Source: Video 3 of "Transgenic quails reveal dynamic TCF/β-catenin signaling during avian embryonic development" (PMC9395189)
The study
The authors made two transgenic quail lines carrying fluorescent reporters of TCF/β-catenin transcription (the output of canonical Wnt signalling, though β-catenin can also act without Wnt ligand), and examined them in fixed and living embryos.

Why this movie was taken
To follow the reporter live in an early somite. The embryo is E2.5, from the 12xTFd2GFP line: 12 TCF/LEF binding sites drive a cytoplasmic, destabilised GFP (green; half-life about 2 h, so changes faster than that are hard to see). No other treatment is mentioned. One confocal plane of the somite is shown (given as 10 µm); stacks were taken every 15 min for 9 h. Scale bar 30 µm. The clock reads 0:00:00 at the start and is out of view in the last frame; the picture also shifts within the frame. Arrowheads were added by the authors: magenta points to two cells in the dorsal part of the dorso-medial lip (DML), white to a site in the caudal DML.

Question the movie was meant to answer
How does the reporter signal in individual cells of the somite behave over several hours, and what do the marked cells do?

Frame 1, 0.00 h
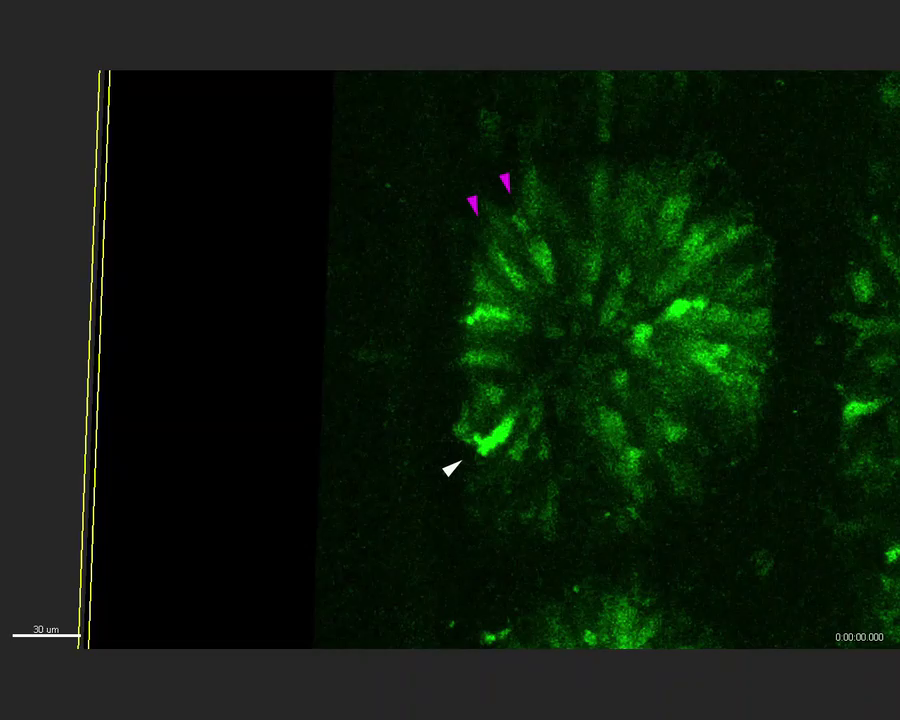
The system is a young somite, a ball of mesodermal epithelium beside the neural tube. Its dorsal part becomes the dermomyotome, whose dorso-medial lip (DML) supplies the first myotome muscle cells. In other work, Wnts from the dorsal neural tube stabilise β-catenin here, which joins TCF/LEF on DNA to switch on target genes. In chick DML, however, Wnt ligand was linked to weak reporter activity without myogenesis, while strong activity and muscle initiation needed NOTCH signalling from passing neural crest and β-catenin released from cell junctions (PMC4917337). The short-lived GFP reports recent transcription from either source, and live filming asks whether each cell holds a steady level or changes it as it moves or differentiates.

At the start, the somite is still epithelial: elongated cells radiate around a dark centre, probably where their apical ends meet. Most carry some reporter, but unevenly. A very bright cell, or tight group, lies in the caudal DML beside the white arrowhead, another bright cell lies midway along the medial border, and several more lie laterally, while many neighbours are dim. The two magenta-marked DML cells carry moderate signal, above most of their neighbours but well below the brightest cells. Strong and weak cells side by side suggest that responses differ cell by cell rather than following a smooth ligand gradient alone, though cells crossing the single plane differently would add some variation.

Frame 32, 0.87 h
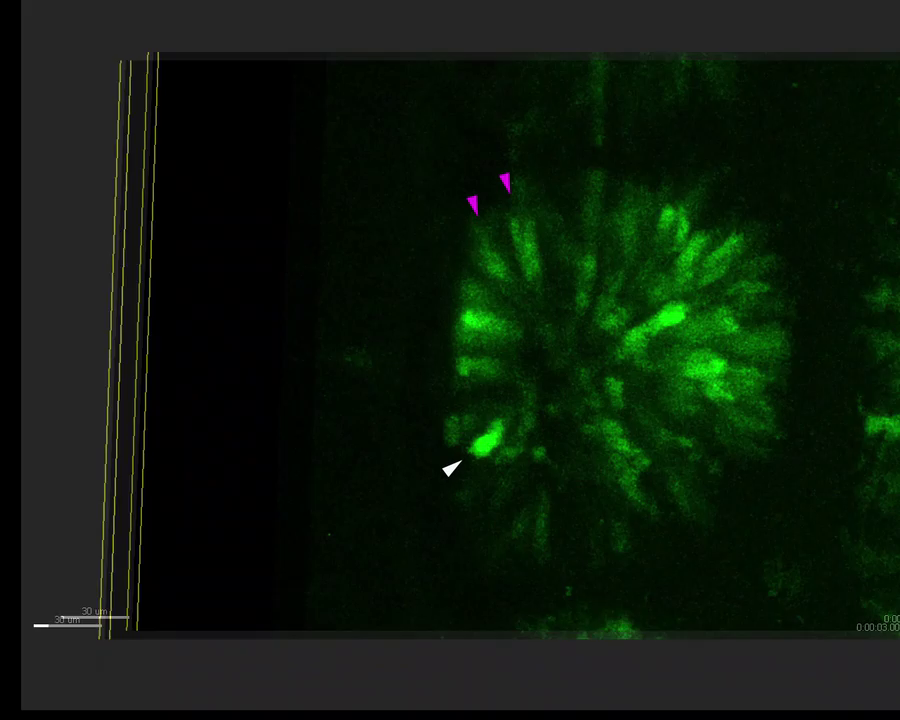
The somite largely keeps its uneven TCF/β-catenin output during this first hour, while individual cells change shape within an epithelium that remains radially organised. The cell or tight group in the caudal DML stays among the brightest but becomes more compact, and the bright medial-border cell also persists. Since GFP has a half-life of about 2 h, this persistence fits continued transcription but could partly be inherited protein.

Laterally, a bright cell body and a spot nearer the centre come to look like one elongated cell pointing toward the apical side. The cell may have stretched, or its slender apical part may have come into the plane. A neighbour briefly shows a signal-poor core inside a bright rim, perhaps its nucleus.

The two magenta-marked DML cells remain moderate and elongated, standing out slightly better. This frame blends two time points, so that is not yet evidence of reporter induction. No division or departure from the epithelium is evident.

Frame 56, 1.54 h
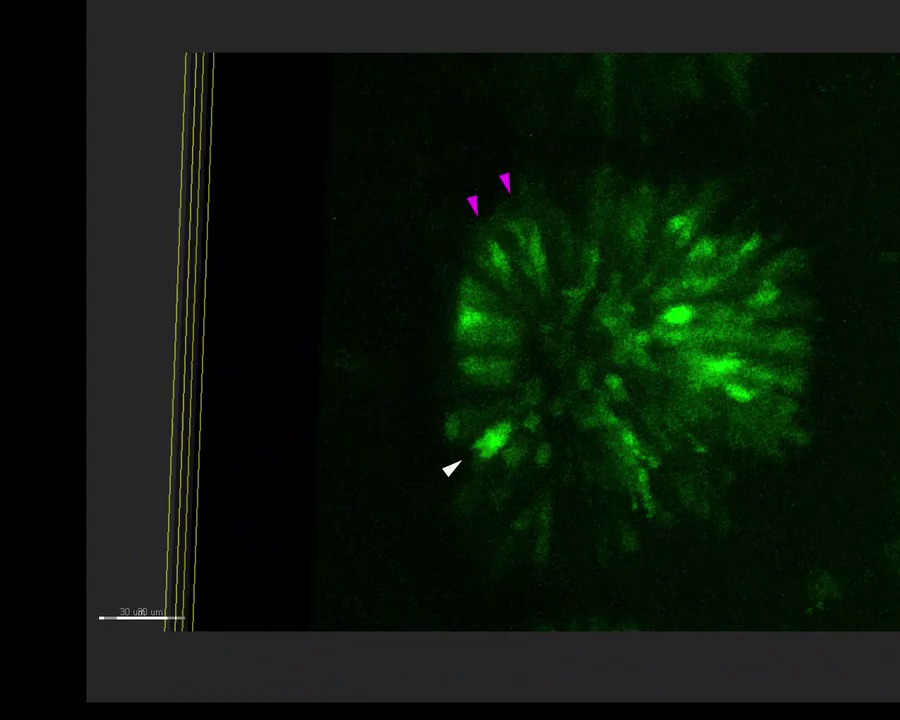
The somite broadens mediolaterally while its epithelium stays radial: the lateral border moves outward steadily, by very roughly 10 µm, while the medial border beside the neural tube stays put. Cell growth, spreading of the epithelium or a slow tilt through the single plane could each explain this.

Within it, TCF/β-catenin output remains uneven. The lateral cell that had looked stretched toward the apical side is now a compact, bright body; it has either retracted or its slender apical part has left the plane, and I see no daughters that would make this a mitosis. Next to it, a second bright body separates from the strong lateral group, which could be a division or a neighbour coming into view.

The magenta-marked DML cells stay in place; the more medial one has a more distinct bright body, but its gain is too small to call induction. The caudal DML signal persists, and its slightly softer look here falls in a blended frame. Nearer the centre, a caudal streak thins and looks beaded, perhaps a stretched cell or small fragments.

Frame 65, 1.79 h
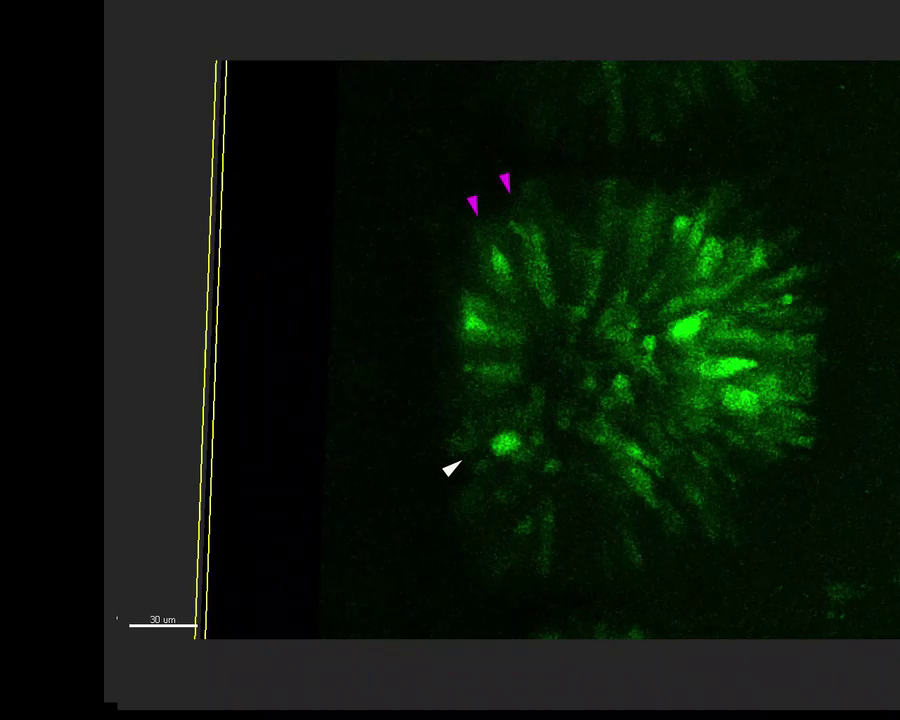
The bright caudal DML cell or tight group rounds up, moves inward and loses signal, while elsewhere reporter-positive cells mainly change shape, or show a different part of themselves, within an uneven pattern that holds. The caudal DML body becomes compact and nearly round, about 11 µm across, and sits a few micrometres further in from the border. Rounding toward the apical side would fit a cell preparing for mitosis in this epithelium, though I see no division yet, and a basal process leaving the plane would look similar. The GFP it shows in this section falls by a quarter or more within about 15 minutes, whereas decay with a 2 h half-life would remove under a tenth, so part of the cell has probably left the plane.

Laterally, the cell that had become compact is again drawn out along the radial axis. Of the two bodies beside it, one is now a smooth spindle and the other broader and brighter. They do not look like a fresh daughter pair. Because so many cells change in one step, a small shift in the optical section probably contributes, and the brightening need not be new transcription.

The beaded caudal streak now resolves into smooth, elongated bodies, so cells seem likelier than the fragments suggested earlier. The magenta-marked cells stay elongated and moderate, without clear induction.

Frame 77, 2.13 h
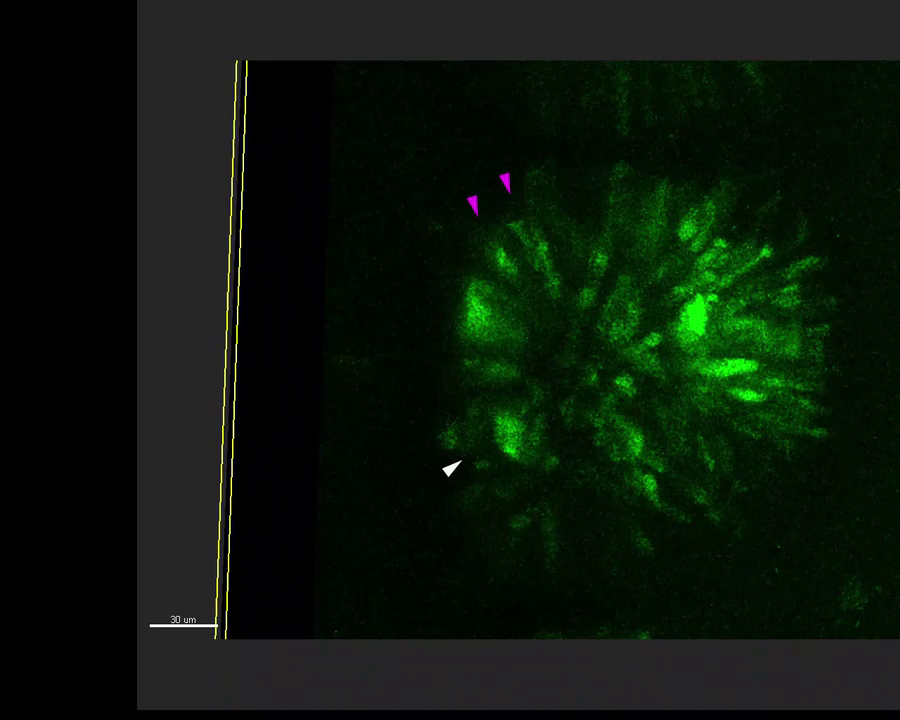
The caudal DML cell or tight group enlarges in a single 15-minute step, without a general change in TCF/β-catenin output. Its round body becomes a dimmer, plump oval, about 19 by 11 µm, with a dimmer flank, and lies a little further from the medial border. Its summed signal in the section rises as its brightness per area falls, so more of the cell, or a second cell, has come into the plane. A rounded cell that swells and lengthens would fit approaching division, but there are not yet two separate bodies. Beside the white arrowhead, the faint reporter-positive cell at the medial border, present since the first half hour, stays where it was, so nothing indicates a cell leaving the epithelium.

Laterally, the brightest cell broadens across the radial axis, while a wide neighbour narrows into a spindle. Such quick, opposite changes fit cell reshaping or movement through the section better than new transcription, given GFP's 2 h half-life.

The more medial magenta-marked cell is now smaller and slightly dimmer, so its earlier gain was not the start of sustained induction.

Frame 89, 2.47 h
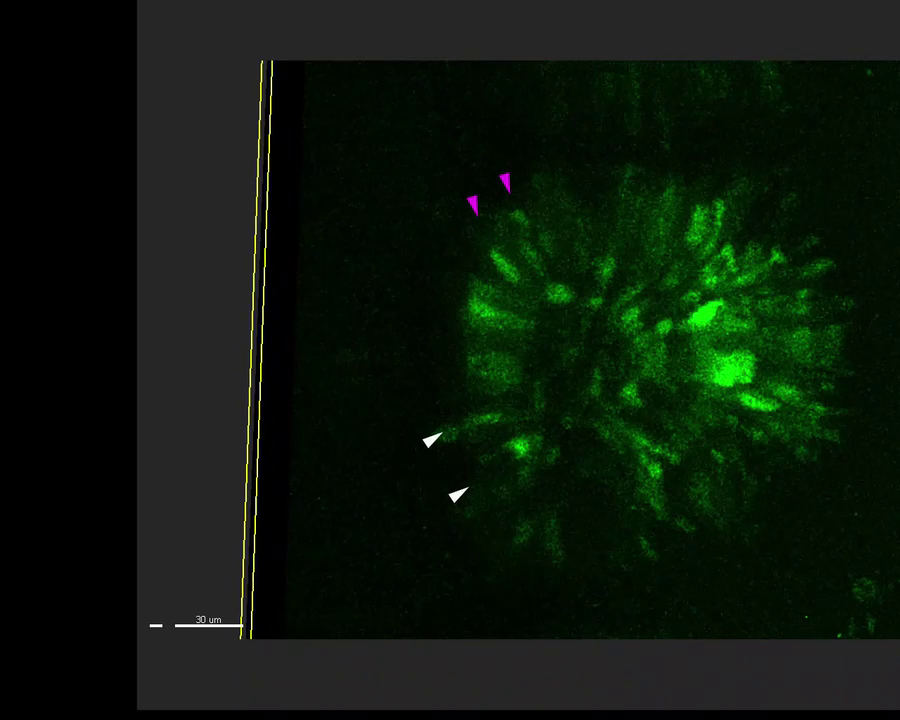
The caudal DML cell or tight group has split into two reporter-positive bodies, which makes division the likeliest reading. The swollen oval first gives way to two smaller bodies about 17 µm apart and nearly equal in brightness, each dimmer than the oval, as expected if a parent shares its GFP between daughters; the authors' single white arrowhead becomes two at this step. The body nearer the medial border then becomes a thin process reaching toward the faint cell at that border, while its partner stays compact and brighter. The earlier rounding and inward shift support division, but a cytoplasmic reporter cannot show chromosomes, so two adjoining cells that separated cannot be excluded. The faint border cell was there before the split, so it is probably a neighbour rather than a daughter.

In the dorsal DML, a body beneath the less medial magenta arrowhead shifts inward, then rounds near the centre. This resembles the apical nuclear movement that precedes mitosis in other pseudostratified epithelia. A thin, faint strand stays behind toward the border, so two overlapping cells may be involved. The more medial marked cell remains a spindle.

Laterally, one spindle broadens into a bright block while the brightest cell narrows, again fitting reshaping or movement through the plane better than fresh transcription.

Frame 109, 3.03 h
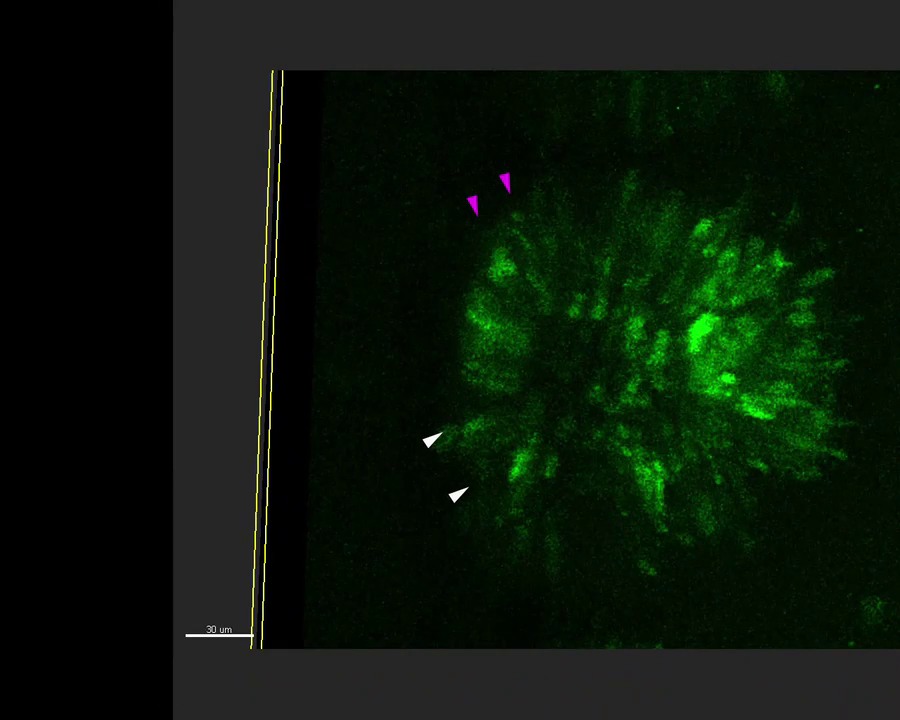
Cells in the DML keep changing shape and position, while the somite's radial epithelium and uneven TCF/β-catenin output hold. The two caudal DML bodies stay apart. The inner one, compact before, lengthens into a spindle with a dim neighbour, and the one beside the border shortens into a broader, fainter patch. This would fit daughters re-extending after division, one per white arrowhead, but separation of two adjoining cells remains possible.

In the dorsal DML, the rounded body near the apical centre gives way to a cluster of dim fragments, then to two small bodies side by side. An apical division is plausible, though one of these bodies may be an older neighbour. A thin strand persists toward the border beneath the less medial magenta arrowhead, much fainter than the marked cell was at the start, so the marked cell may still be there with little of it in the plane. The more medial marked cell broadens near the border, without clear induction.

Laterally, the bright block fades within half an hour into a diffuse area with a small bright spot. Switching off transcription would leave roughly 85% of the GFP after that time, so reshaping, division or leaving the plane explains the loss better.

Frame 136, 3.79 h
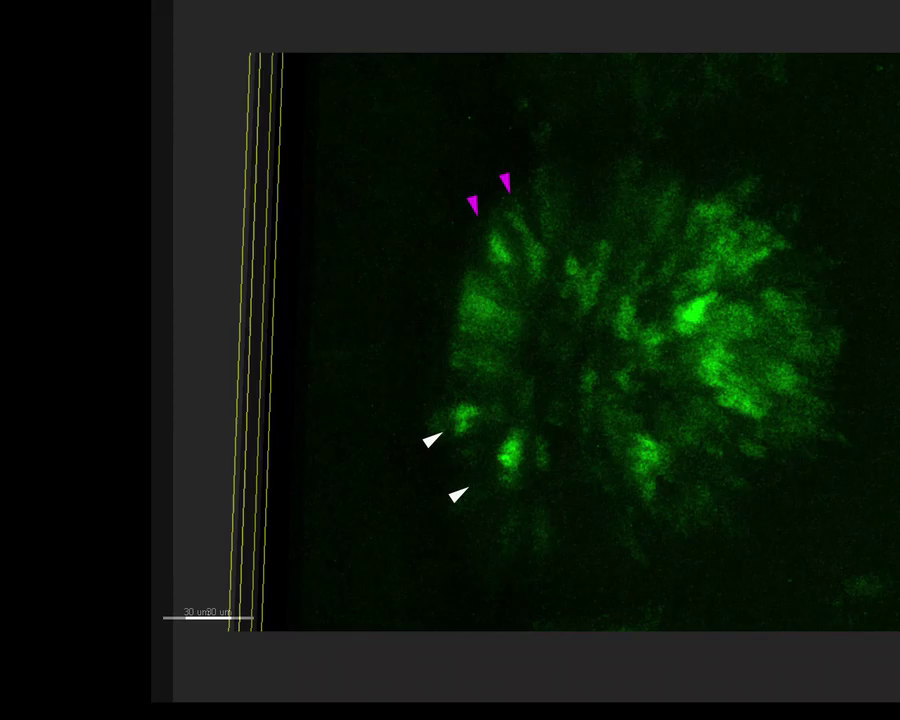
The somite keeps its uneven TCF/β-catenin output, and its two caudal DML bodies remain separate and become more alike. The one by the medial border thins to a streak, then becomes a compact, brighter body, while its inner partner shortens and brightens. Paired daughters with inherited GFP would look like this, but so would two neighbours. Renewed transcription is possible, though concentration into the section could also brighten both.

In the dorsal DML, both magenta-marked cells are elongated spindles side by side, slightly clearer than before. Because a thin spindle persists below the less medial arrowhead while small bodies remain near the centre, those bodies may be other cells; the apical division suggested earlier is now less likely.

Laterally, the brightest cell switches between narrow spindle and broad block. Cells across the somite lengthen and shorten in the same steps, and the lateral border shifts with them, which points to tissue movement through the plane. Some earlier "reshaping" probably shares this cause.

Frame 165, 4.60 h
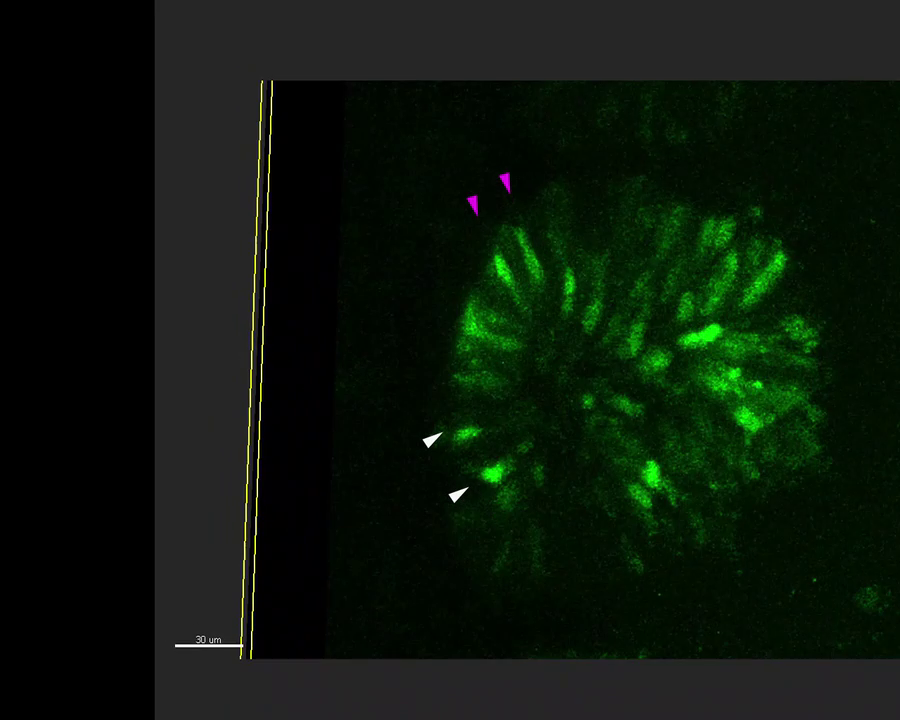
The somite's cells now read as separate, slender, radially arranged spindles, so its epithelium is intact 4.6 h in and TCF/β-catenin output still differs from cell to cell. The diffuse block along the medial border and much of the lateral group resolve into individual cells. Because this happens everywhere at once, and the lateral border swings outward and back by several micrometres between successive time points without a lasting change, a shift or steadying of tissue in the plane probably contributes.

Within the caudal DML, the inner cell moves differently from its partner: it rounds up and shifts several micrometres medially and further caudally, mostly in the last half hour. Both bodies now lie near the medial border, as expected if daughters return basally after an apical division, though their origin remains unproven.

The two magenta-marked DML cells persist side by side as brighter, sharper spindles, the more medial one now clearly above its level at the start. Rising transcription is possible, but nearby cells sharpen too, so induction is not yet established.

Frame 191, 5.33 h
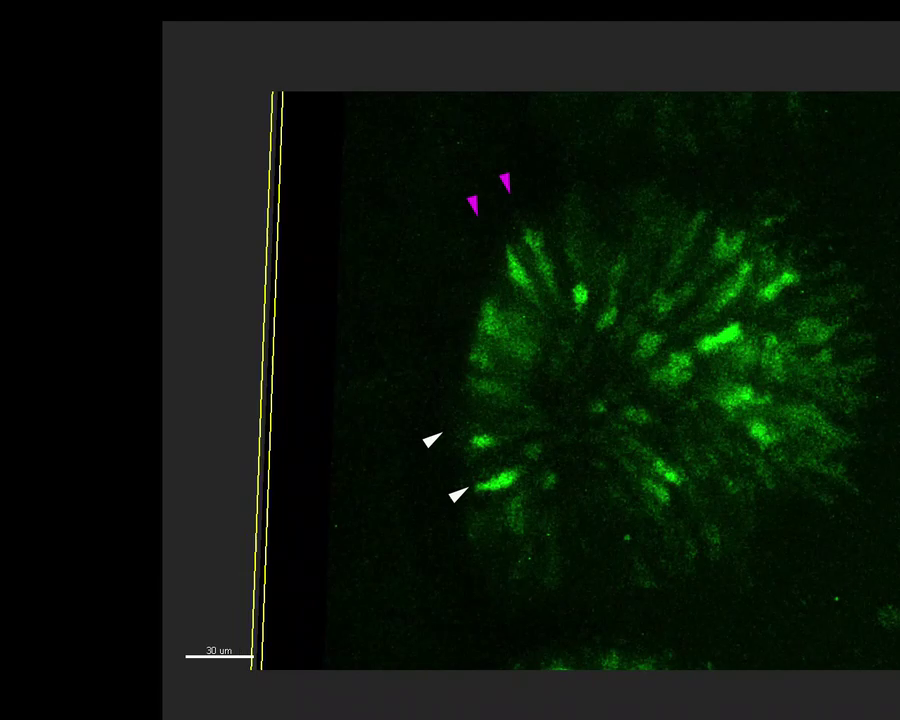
The caudal DML cell that had rounded is now stretching back out along the epithelium's radial axis. Over the interval its compact body becomes a spindle, mostly in the last quarter-hour, with one end near the medial border. Its partner stays small, compact and dimmer. Re-extension after division would look like this, but so would an ordinary epithelial cell changing shape. Their unequal signal need not mean unequal transcription, since differing amounts of each cell lie in the plane.

In the dorsal DML, the two magenta-marked spindles persist at about the same strength or slightly lower, so their earlier brightening has not continued. A neighbour just lateral to them shortens, looks briefly two-lobed, then becomes one small round body. Pre-mitotic rounding is possible, but the lobes precede the single body, so they are not evidence of division.

The lateral border moves outward by roughly 10 µm, mostly in one step, but the medial border moves the same way by about 7 µm in that step, and the medial cells blur into a block. Most of the change is therefore the whole somite shifting, with little true broadening, which argues against growth.

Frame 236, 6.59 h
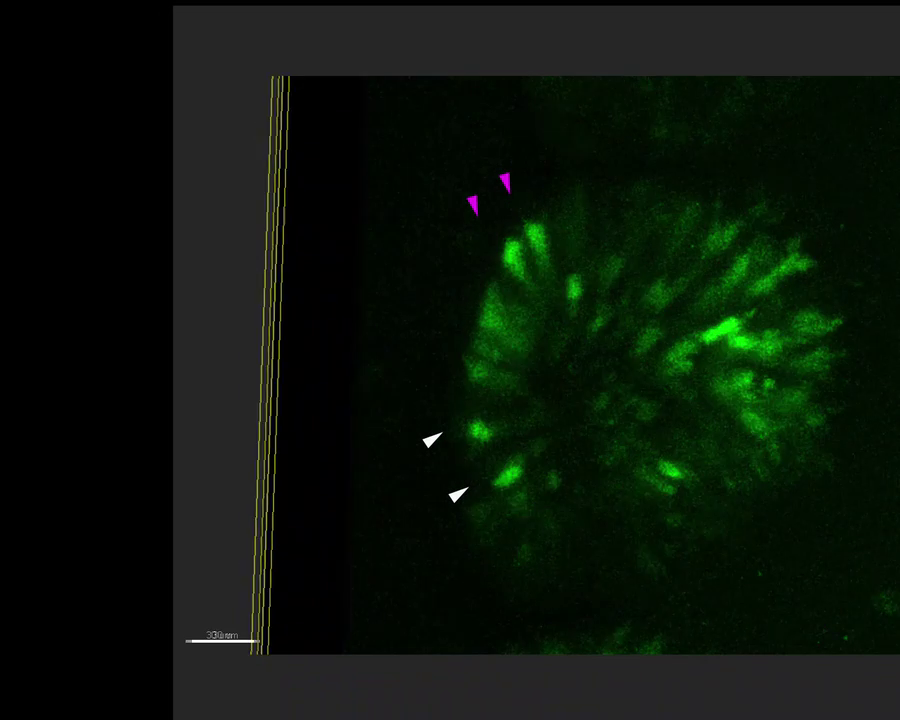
The two magenta-marked DML cells now gather their bodies toward the basal border and shine more strongly. The less medial one first shows a thin process reaching outward past the border, for about half an hour; once this is no longer visible, both cells become short, club-shaped bodies. Cytoplasm concentrating basally could raise their signal, but the small round neighbour and the caudal DML cell do not brighten with them. Rising TCF/β-catenin transcription is therefore more plausible than before, though this frame blends time points.

In the caudal DML, the larger cell shortens again, then ends smaller, dimmer and slightly further from the border, while its partner becomes nearly as bright. Its earlier re-extension was transient. The round neighbour lengthens without dividing, so pre-mitotic rounding is not supported.

Laterally, a second bright body appears against the brightest cell's basal end and persists; this could be a daughter or a neighbour entering the plane. The lateral border retreats again, mostly in one step, consistent with tissue shifting.

